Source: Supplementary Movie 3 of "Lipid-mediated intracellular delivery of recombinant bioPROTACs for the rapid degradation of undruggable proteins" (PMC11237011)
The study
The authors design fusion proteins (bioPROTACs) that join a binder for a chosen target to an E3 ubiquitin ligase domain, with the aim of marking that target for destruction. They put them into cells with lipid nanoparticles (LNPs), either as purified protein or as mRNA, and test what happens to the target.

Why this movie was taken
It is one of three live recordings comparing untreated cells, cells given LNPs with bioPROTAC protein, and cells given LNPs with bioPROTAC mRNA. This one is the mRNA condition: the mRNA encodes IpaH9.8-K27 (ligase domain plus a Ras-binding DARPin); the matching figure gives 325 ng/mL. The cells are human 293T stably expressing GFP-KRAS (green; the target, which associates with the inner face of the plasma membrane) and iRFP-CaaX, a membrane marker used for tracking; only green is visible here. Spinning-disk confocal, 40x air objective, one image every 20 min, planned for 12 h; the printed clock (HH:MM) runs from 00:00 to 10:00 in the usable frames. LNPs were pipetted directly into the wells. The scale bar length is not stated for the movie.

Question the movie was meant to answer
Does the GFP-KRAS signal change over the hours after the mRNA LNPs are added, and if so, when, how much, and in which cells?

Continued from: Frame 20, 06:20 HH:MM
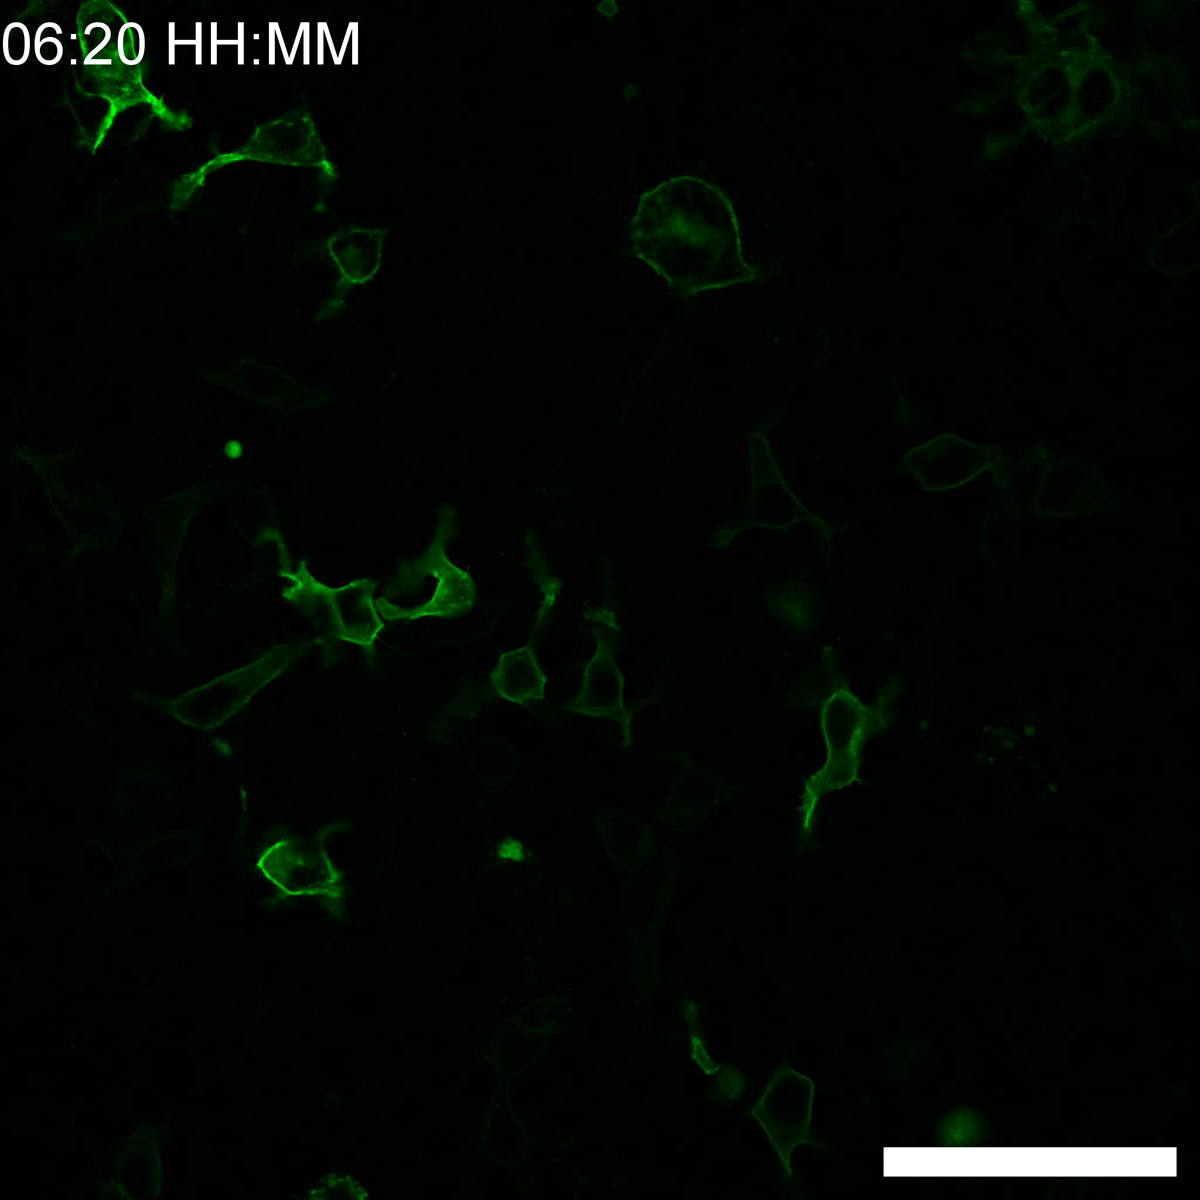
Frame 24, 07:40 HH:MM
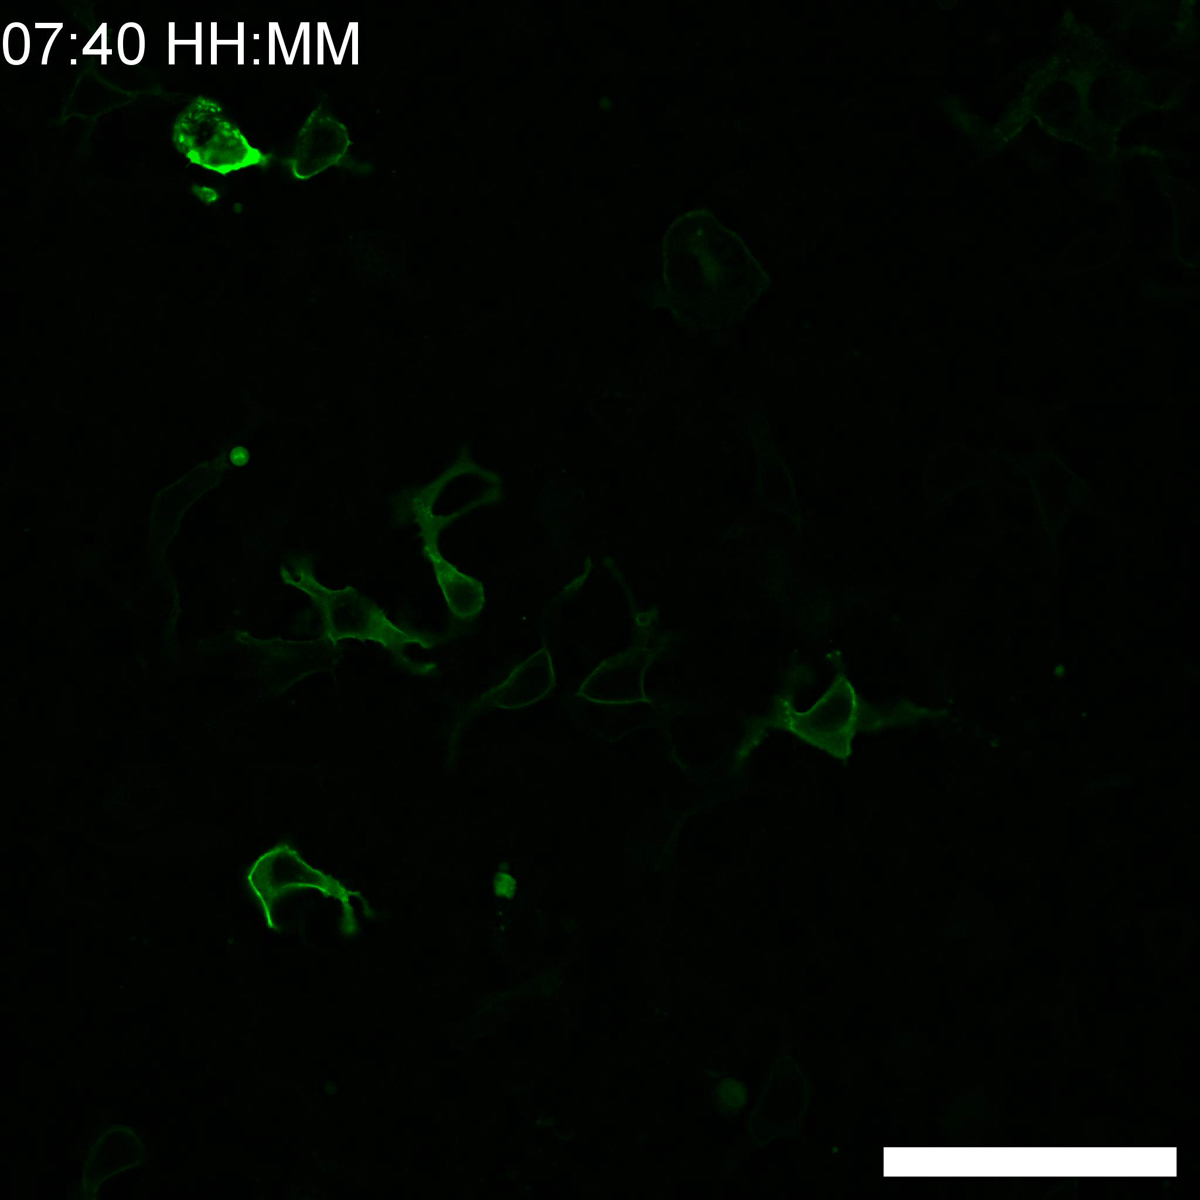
The cells continue to clear GFP-KRAS, with a stepwise dimming that now leaves only a few strong expressers. A small cell below the upper-left pair gives a clear case: it keeps its place and outline while its membrane signal fades at each time point, to almost nothing by 07:40. The large upper-middle cell loses about two-thirds of its signal, leaving a faint rim and a hazy internal patch. Neither shows a lasting rise in cytoplasmic signal, which again fits protein loss.

The lower-left cell stays as bright as at 06:20, and the left-centre cells lose less than a third while stretching and bending. Their concave edges probably mould around neighbours that have lost their target, suggesting cells remain in the dark areas. The small sphere at left keeps its signal and the lower-middle fragment most of it, as expected if dead remnants no longer degrade KRAS.

The brightest upper-left cell withdraws its extensions and becomes compact and granular, with a separate fragment beside it by 07:40. It may be dying, so its brightness may not mean healthy resistance.

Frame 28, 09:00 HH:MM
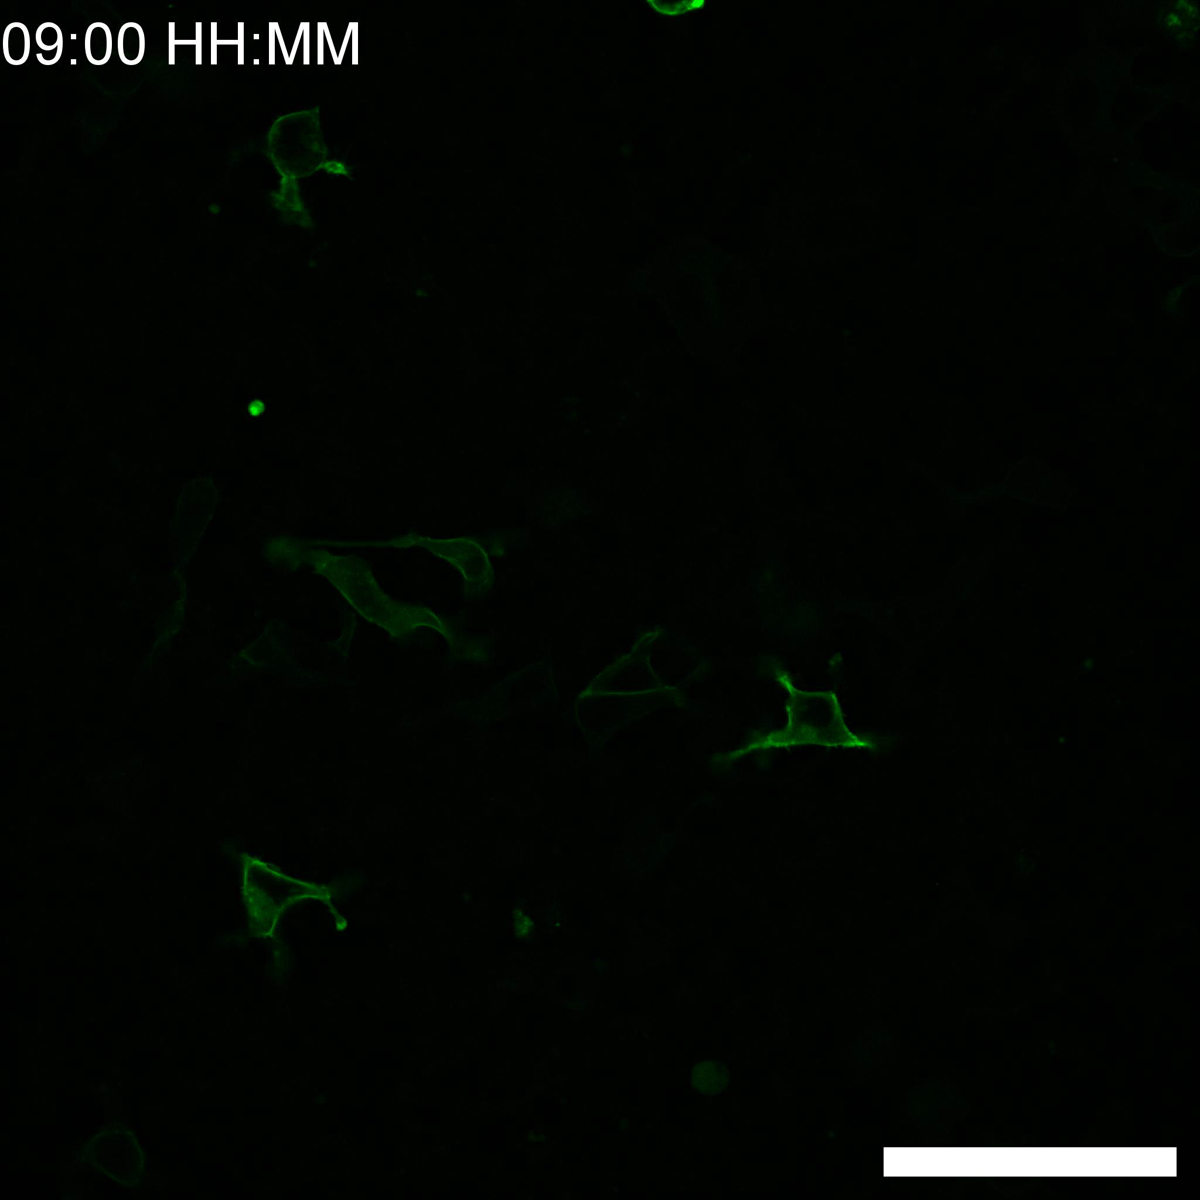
The cells keep clearing GFP-KRAS, but with little target left the change is now mostly in the remaining holdouts. The large upper-middle cell, reduced to a faint rim at 07:40, fades almost to background by 08:40, and the upper-right cluster nearly disappears too while its cell outlines keep their shape, so these cells dim in place. The left-centre cells lose over 40% of their signal while staying active: one pulls in its upper arm and by 08:20 holds a long, thin process reaching its neighbour's far end. Losing GFP-KRAS has not visibly stopped them moving. They barely dimmed before 06:20, so degradation seems to have started late in them, perhaps because their mRNA escaped endosomes or was translated late.

The lower-left cell has now lost about a third since 07:40. The mid-right cell and the ragged upper-left cell lose essentially nothing, probably through low mRNA uptake or translation.

The granular upper-left cell shrinks to clumps at 08:00 and is gone by 08:20, with its fragment fading afterward. This supports death and detachment, so not every lost signal is degradation. The left sphere stays bright, while the lower-middle fragment shrinks and dims.

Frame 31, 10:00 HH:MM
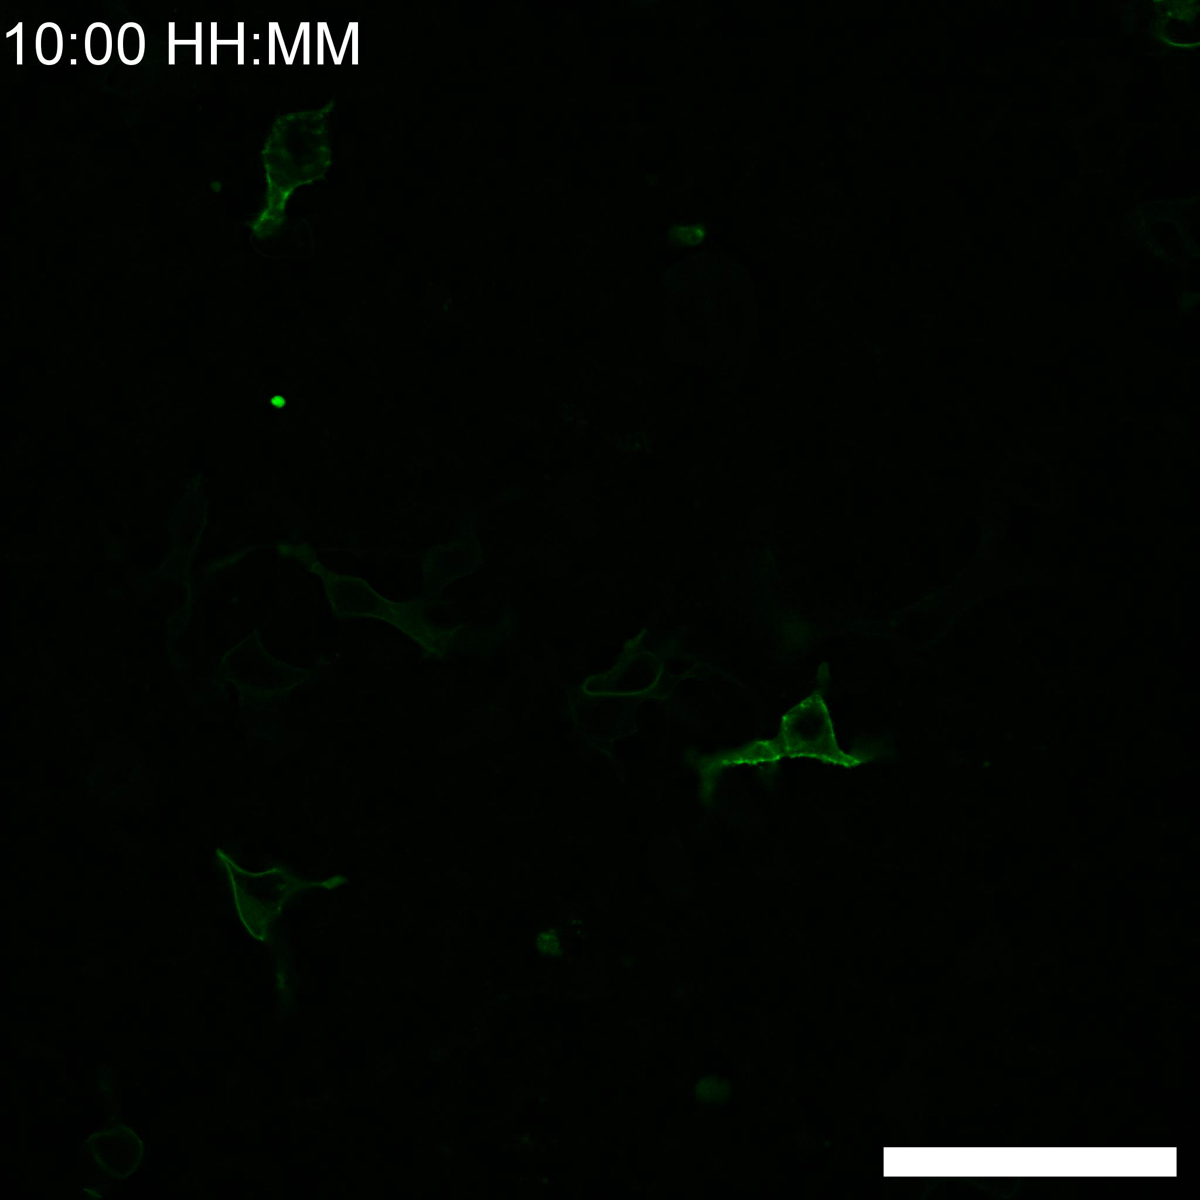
The cells finish clearing GFP-KRAS almost everywhere, leaving about 3% of the starting signal, and the holdouts at left-centre and lower left are now giving way. The upper left-centre cell rounds into a ring between 09:20 and 09:40 while its long process thins to a thread, then fades to a trace. Its neighbour stays stretched while dimming at each time point; together they lose about 60% in this hour, and the lower-left cell about half. That is at least as fast as the sheet fell earlier, so these cells were late to start degrading KRAS rather than slow at it. Weak cells nearby still change shape as barely visible outlines, which shows that some cells in the dark areas are alive and in place.

The mid-right cell keeps a strong membrane signal, no lower than at 05:00, while it reshapes and lengthens a process, which fits little mRNA delivery or translation. The ragged upper-left cell also persists.

Overall, loss began between about 01:20 and 01:40, had taken roughly 30% by 02:00 and half just before 03:00, and was nearly sheet-wide by 10:00, with a few exceptions. Evidently untreated cells in the companion movie ended slightly brighter, so bleaching is not the cause; the treatment is, although ligase activity itself is not seen.

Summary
KRAS normally sits on the inner face of the plasma membrane, where its level reflects the balance between synthesis and degradation. The delivered mRNA should shift that balance: translated IpaH9.8-K27 binds Ras and ubiquitinates it for the proteasome. For the first hour GFP-KRAS outlined a motile, nearly confluent sheet and tracked the evidently untreated companion field, probably while mRNA escaped endosomes and ligase accumulated. The signal then fell away from that control, by about 20% at 01:40, 30% at 02:00, half just before 03:00, two-thirds at 03:40, 80% at 05:00 and 90% at 06:20. By 10:00 about 3% remained, in a few cells. From 02:00 to 06:20 the half-time was about 1.5 hours. The remaining GFP-KRAS stayed mostly on membranes without lasting cytoplasmic build-up, which fits destruction better than release from the membrane. Cells kept rounding, respreading and extending processes, while a few apparently died. Ligase, ubiquitination and proteasome activity were never visible, so that chain is inferred.

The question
The movie, read with its companions, clearly answers whether, when and roughly how much: GFP-KRAS falls in most cells, starting between about 01:20 and 01:40 (compare 01:00), halving before 03:00 and nearly gone by 10:00. The percentages are for the whole field and assume a linear display. As to which cells, dim and bright regions lose similar fractions over the first five hours; weak expressers only seem to disappear first because they reach background sooner. Single cells do differ: the large upper-middle, left-centre and lower-left cells fall late, and the mid-right and ragged upper-left cells stay bright at 10:00. Cells fading in place between 06:20 and 07:40 support loss of protein, but detachment could contribute to dark areas because iRFP-CaaX is not shown. The evidently untreated movie stays within about 6% of its start for four hours and ends brighter, so bleaching is excluded as the main cause. The other treated movie, evidently the protein LNPs, falls sooner (half by about 02:10) but levels off near 15%, whereas this field keeps falling, as expected if mRNA keeps making ligase. Whether loss needs ligase activity still requires a ligase-dead mRNA.

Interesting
First, several holdouts start late rather than decline slowly. The left-centre pair lost only about 10% between 05:00 and 06:20, then from 07:40 halved about every hour, at least as fast as the sheet had. Late endosomal escape or a slow rise in ligase past a threshold could do this, whereas the mid-right cell may have received little mRNA. Confidence is moderate, since few cells were followed and they changed shape. Co-delivering a reporter mRNA and fitting single-cell decay would separate these.

Second, the large upper-middle cell has a hazy internal patch that dims almost in step with its rim from 03:40 to 07:20, its strength relative to the rim rising only slightly. So the internal GFP-KRAS is also lost, either because it is degraded there or because it exchanges with the membrane. Confidence is low, because a focal plane grazing the membrane could look similar. Organelle markers, z-stacks and a synthesis block would test this.

Third, visible cells change from packed polygons to stretched forms with long processes, in both treated movies, while the untreated sheet stays mostly packed. Ras loss, LNP stress or K27 itself, which binds Ras-GDP and blocks nucleotide exchange (PMC5519984), could loosen contacts, or dark neighbours could simply hide the sheet and leave bright, irregular cells conspicuous. Confidence in the shapes is high, in the cause low. Tracking iRFP-CaaX in all three conditions, with a ligase-dead control, would help.

